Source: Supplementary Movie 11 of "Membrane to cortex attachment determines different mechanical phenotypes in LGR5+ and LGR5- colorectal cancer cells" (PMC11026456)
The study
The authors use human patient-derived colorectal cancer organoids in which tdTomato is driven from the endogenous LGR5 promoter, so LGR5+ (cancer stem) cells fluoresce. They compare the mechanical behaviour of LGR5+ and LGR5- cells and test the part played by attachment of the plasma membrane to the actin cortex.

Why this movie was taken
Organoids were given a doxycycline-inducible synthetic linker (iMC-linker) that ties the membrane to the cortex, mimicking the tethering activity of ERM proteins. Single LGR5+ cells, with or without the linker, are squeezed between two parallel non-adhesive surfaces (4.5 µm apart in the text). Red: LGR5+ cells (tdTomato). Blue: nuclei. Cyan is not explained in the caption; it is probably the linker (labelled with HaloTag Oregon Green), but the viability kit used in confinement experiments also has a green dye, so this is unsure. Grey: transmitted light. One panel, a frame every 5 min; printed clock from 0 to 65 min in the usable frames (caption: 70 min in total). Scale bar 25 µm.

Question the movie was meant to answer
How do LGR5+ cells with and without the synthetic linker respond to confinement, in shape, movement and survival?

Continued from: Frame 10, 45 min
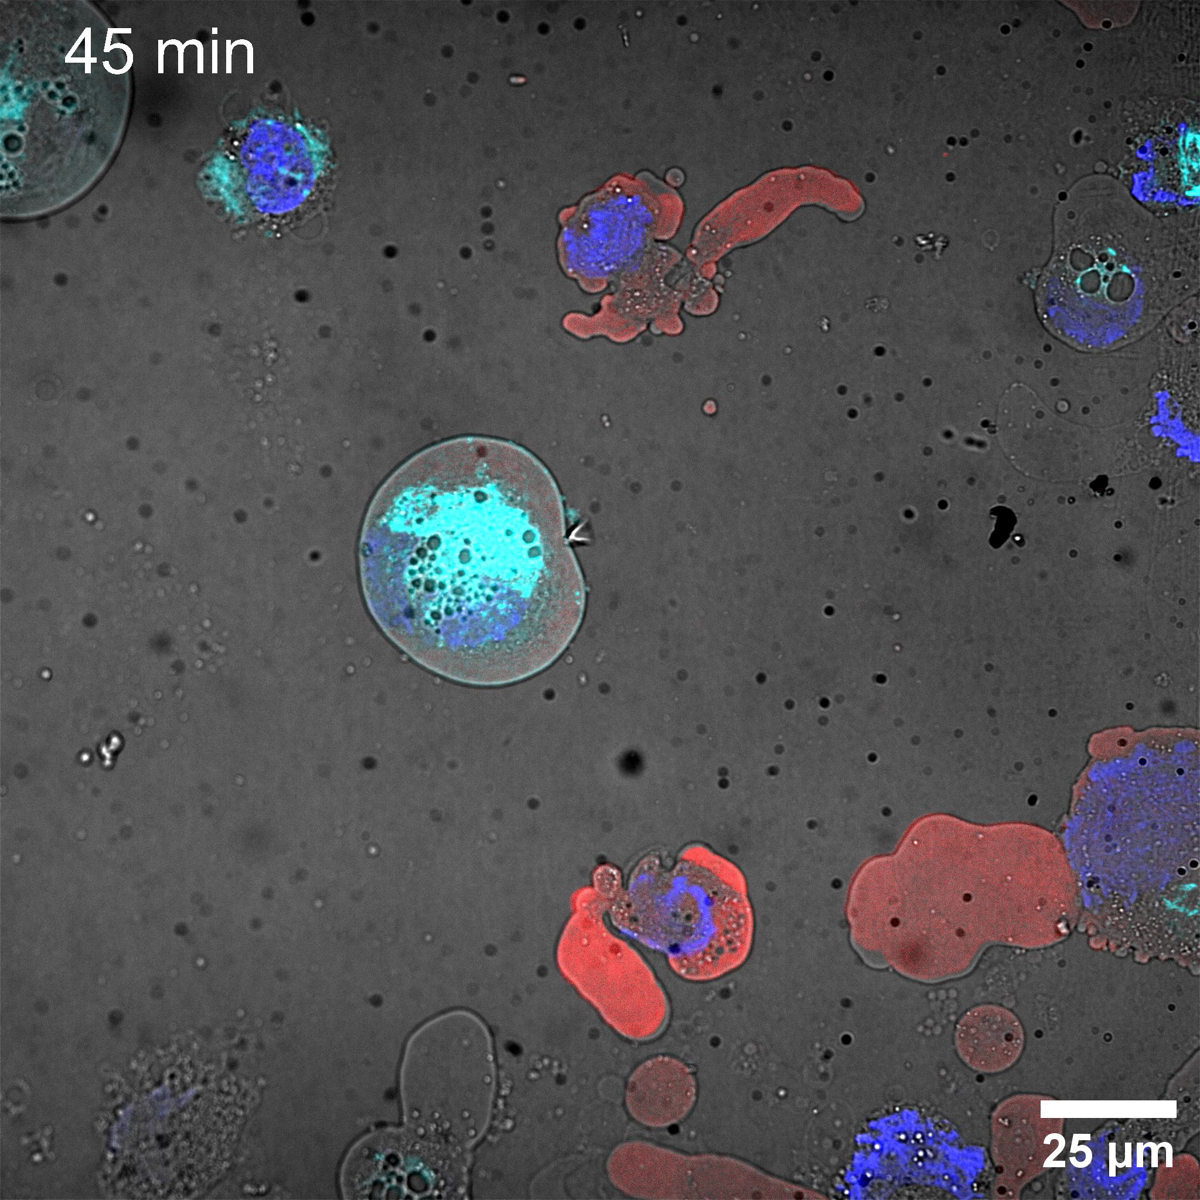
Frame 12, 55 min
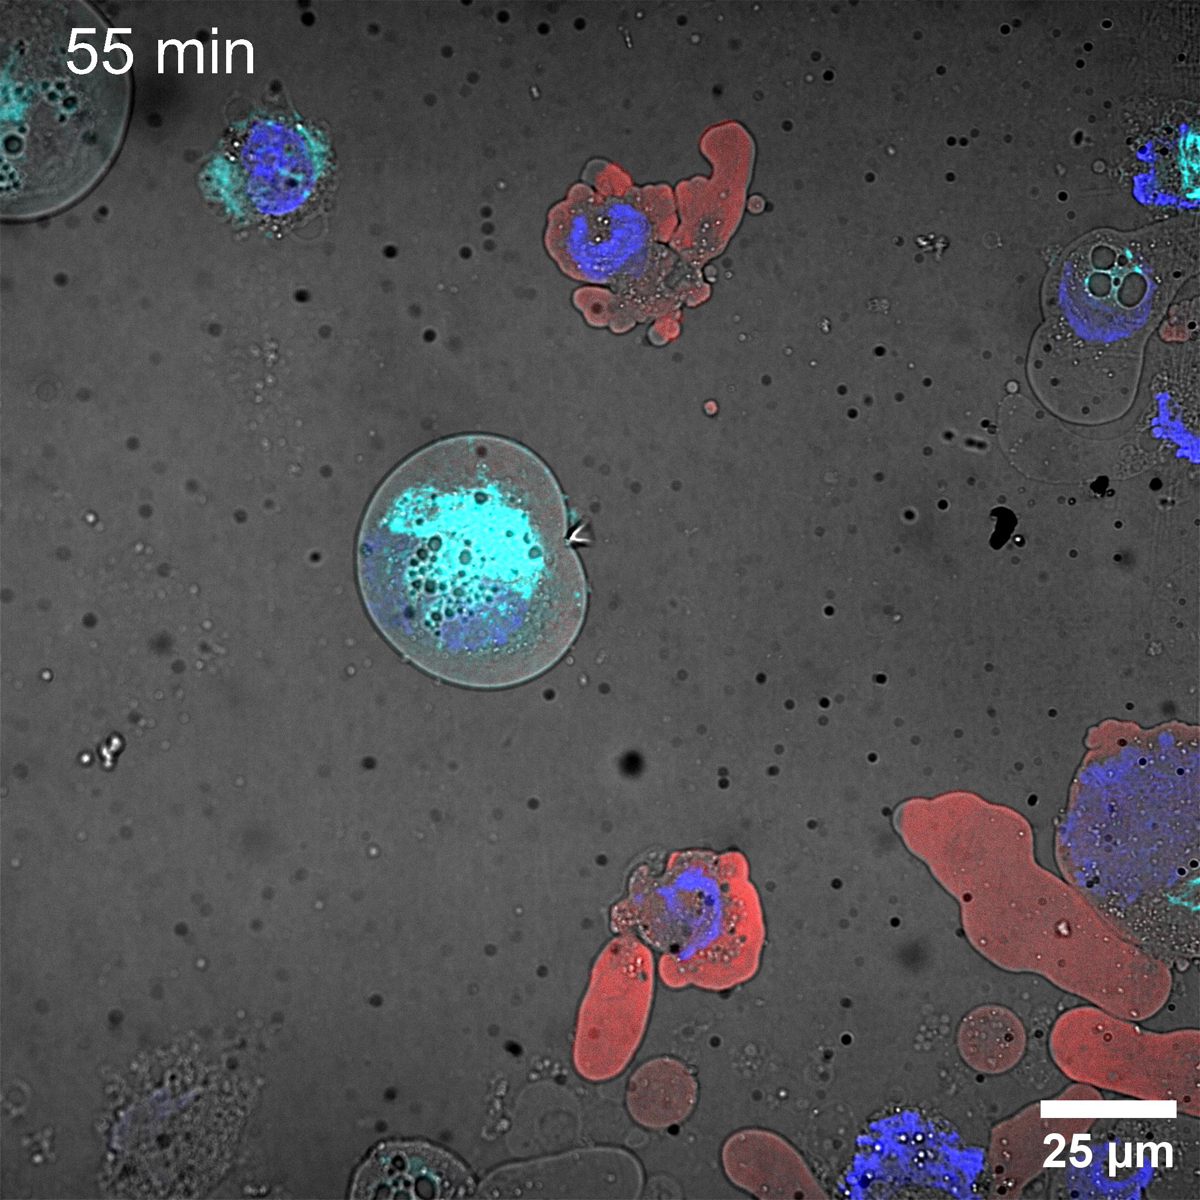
The weakly cyan LGR5+ cell now mostly reshapes the cytoplasm it has already expelled. Its lobe lengthens from about 40 to over 60 µm while narrowing, and swings along the cell's flank. The body shows no clear further shrinkage and makes small tdTomato-filled blebs at its upper margin, so the whole-cell emptying I suggested at 45 min was at most brief. The neck is no longer clear, so whether the lobe is still connected is uncertain.

The brighter cell's lobe shortens and bends by 50 min, then re-extends by 55 min with granules near its base, so organelles are probably entering it. The upper cell replaces a thin arm with a short, hooked one. Its nucleus becomes crescent- or ring-like, perhaps indented by organelles or vacuoles; the brighter cell's was already crescent-shaped.

Two tdTomato-negative cells send lobes out on new sides, showing that blebbing can shift around the cortex. The strongly cyan disc stays smooth, as does another disc with internal cyan and no visible tdTomato. This fits tethering, but neither cell shows that it can still contract. The strongly cyan disc's tdTomato also falls by about a third in these 10 min, against little over a tenth in the upper cell, so it may be leaking or declining rather than simply restrained.

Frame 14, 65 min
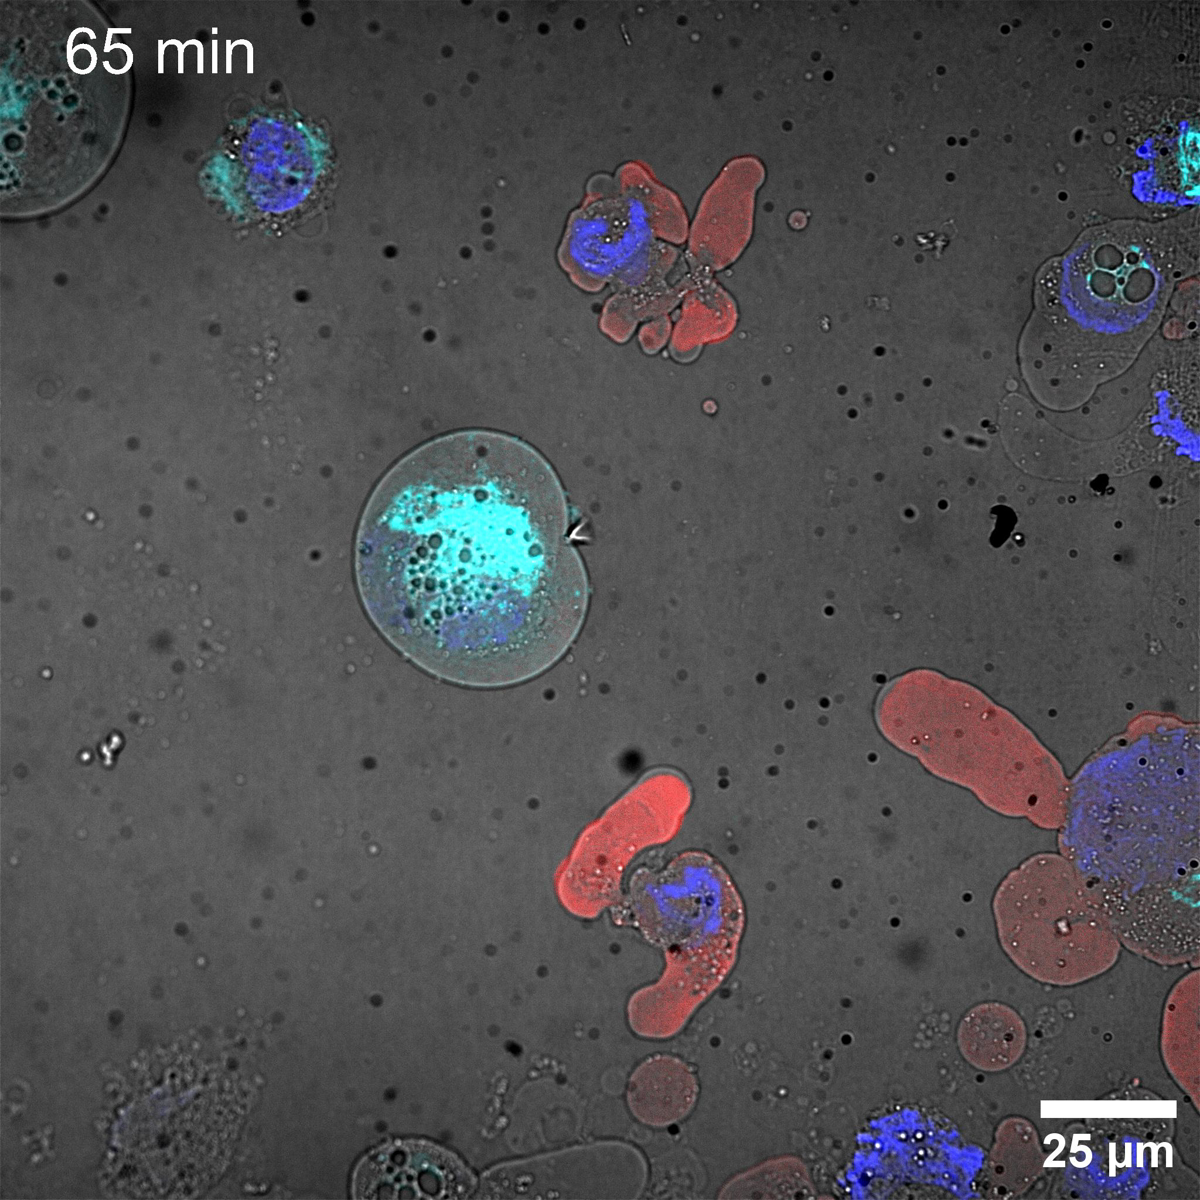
The LGR5+ cells without strong presumed linker signal are still contractile after 65 min of confinement, and the weakly cyan cell now seems to shunt cytoplasm between blebs. By 60 min its long lobe has rounded up and joins the body broadly, settling my doubt at 55 min about whether it was connected. By 65 min that lobe has shrunk to about 25 µm, while one about 40 µm long leaves the flank where small blebs had formed. Pressure probably drives cytosol through the body to wherever membrane yields.

The upper cell extends an arm of over 30 µm through a granular neck, then replaces it with several short lobes by 65 min. The brighter cell's lobe switches sides near the same neck as rim cytoplasm and granules fill an opposing lobe. Neither nucleus travels appreciably.

The strongly cyan disc keeps its outline and stays bleb-free, but it dims further, to roughly a third of its starting tdTomato, and its cyan edge no longer stands out. With no burst or collapse I cannot call this lysis, yet gradual leakage is possible. This field therefore links presumed linker to suppressed blebbing, not to survival, and rests on very few cells.

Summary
Confined LGR5+ cells behave as pressurised bags: a contractile actomyosin cortex probably drives cytosol outward wherever the membrane detaches or the cortex breaks. From 0 min, two tdTomato-positive cells without evident cyan extend long blebs, then retract, redirect and replace them through 65 min. Blebs repeatedly leave the brighter cell near the same narrow neck. The upper cell's nucleus deforms, moves about 12 µm into a former bleb between 20 and 35 min, then stays there. Otherwise cytosol outruns nucleus and granules, and opposing blebs on non-adhesive surfaces give little net travel.

A weakly cyan LGR5+ disc blebs from 10 min, loses that lobe by 25 min, makes a 40 µm lobe at 40 min, and carries two large lobes at 65 min. The strongly cyan disc makes no distinct bleb in 65 min, but one side bulges about 4 µm by 10 min. Cyan then spreads into its rim at 15 min and lines its edge most strongly at 20–40 min, while the margin settles. This fits a linker loading the membrane. Some tdTomato-negative cells bleb too, so blebbing is not unique to LGR5+ cells.

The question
The movie answers partly. For shape, LGR5+ cells with little presumed linker bleb repeatedly (0, 20, 40 and 65 min), whereas the strongly cyan LGR5+ cell stays a nearly smooth disc in the same frames. This fits the linker suppressing blebs, but it is one cell, cyan's identity is unsure, and in the study's linker-free confinement movies, where most LGR5+ cells bleb, at least one stays a disc with only small marginal blebs. Reduced contractility could act alongside tethering, since the iMC-linker lowers cortical tension in other cells (PMC13545285). For movement, protrusions differ greatly, yet neither group migrates clearly. Survival is unresolved: the blebbing cells remain active, the disc keeps its outline but loses most of its tdTomato, and cells already damaged at 0 min cannot be assigned to either group.

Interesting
The strongly cyan disc's tdTomato falls slowly until 40 min, then to roughly a third of its starting level by 65 min. The upper blebbing cell loses about a third over the whole movie, and the weakly cyan cell shows no clear loss; one anucleate body fades as much as the disc, but steadily. The late acceleration favours leakage over bleaching alone. Confidence in the dimming is high, in leakage moderate. A membrane-impermeant dye and unexposed controls would test it.

Vacuoles enlarge in the disc until about 35 min and in tdTomato-negative cells with internal cyan; by 65 min one nucleus curves around them. Macropinocytosis, osmotic stress or linker overexpression might cause this. Dark vacuoles also appear in some confined cells without linker, so linker is not required. Dextran uptake, lysosome markers and uninduced cells would separate these.

The brighter cell reuses nearly the same neck from 5 to 65 min. A stable contractile ring or a lasting cortical weak point might set this site; in confined melanoma cells, myosin concentrates at the neck of large blebs (PMC8253594). Confidence is moderate for persistence, low for mechanism. Imaging actin and myosin every few seconds, with myosin inhibition or local laser ablation, would test it.

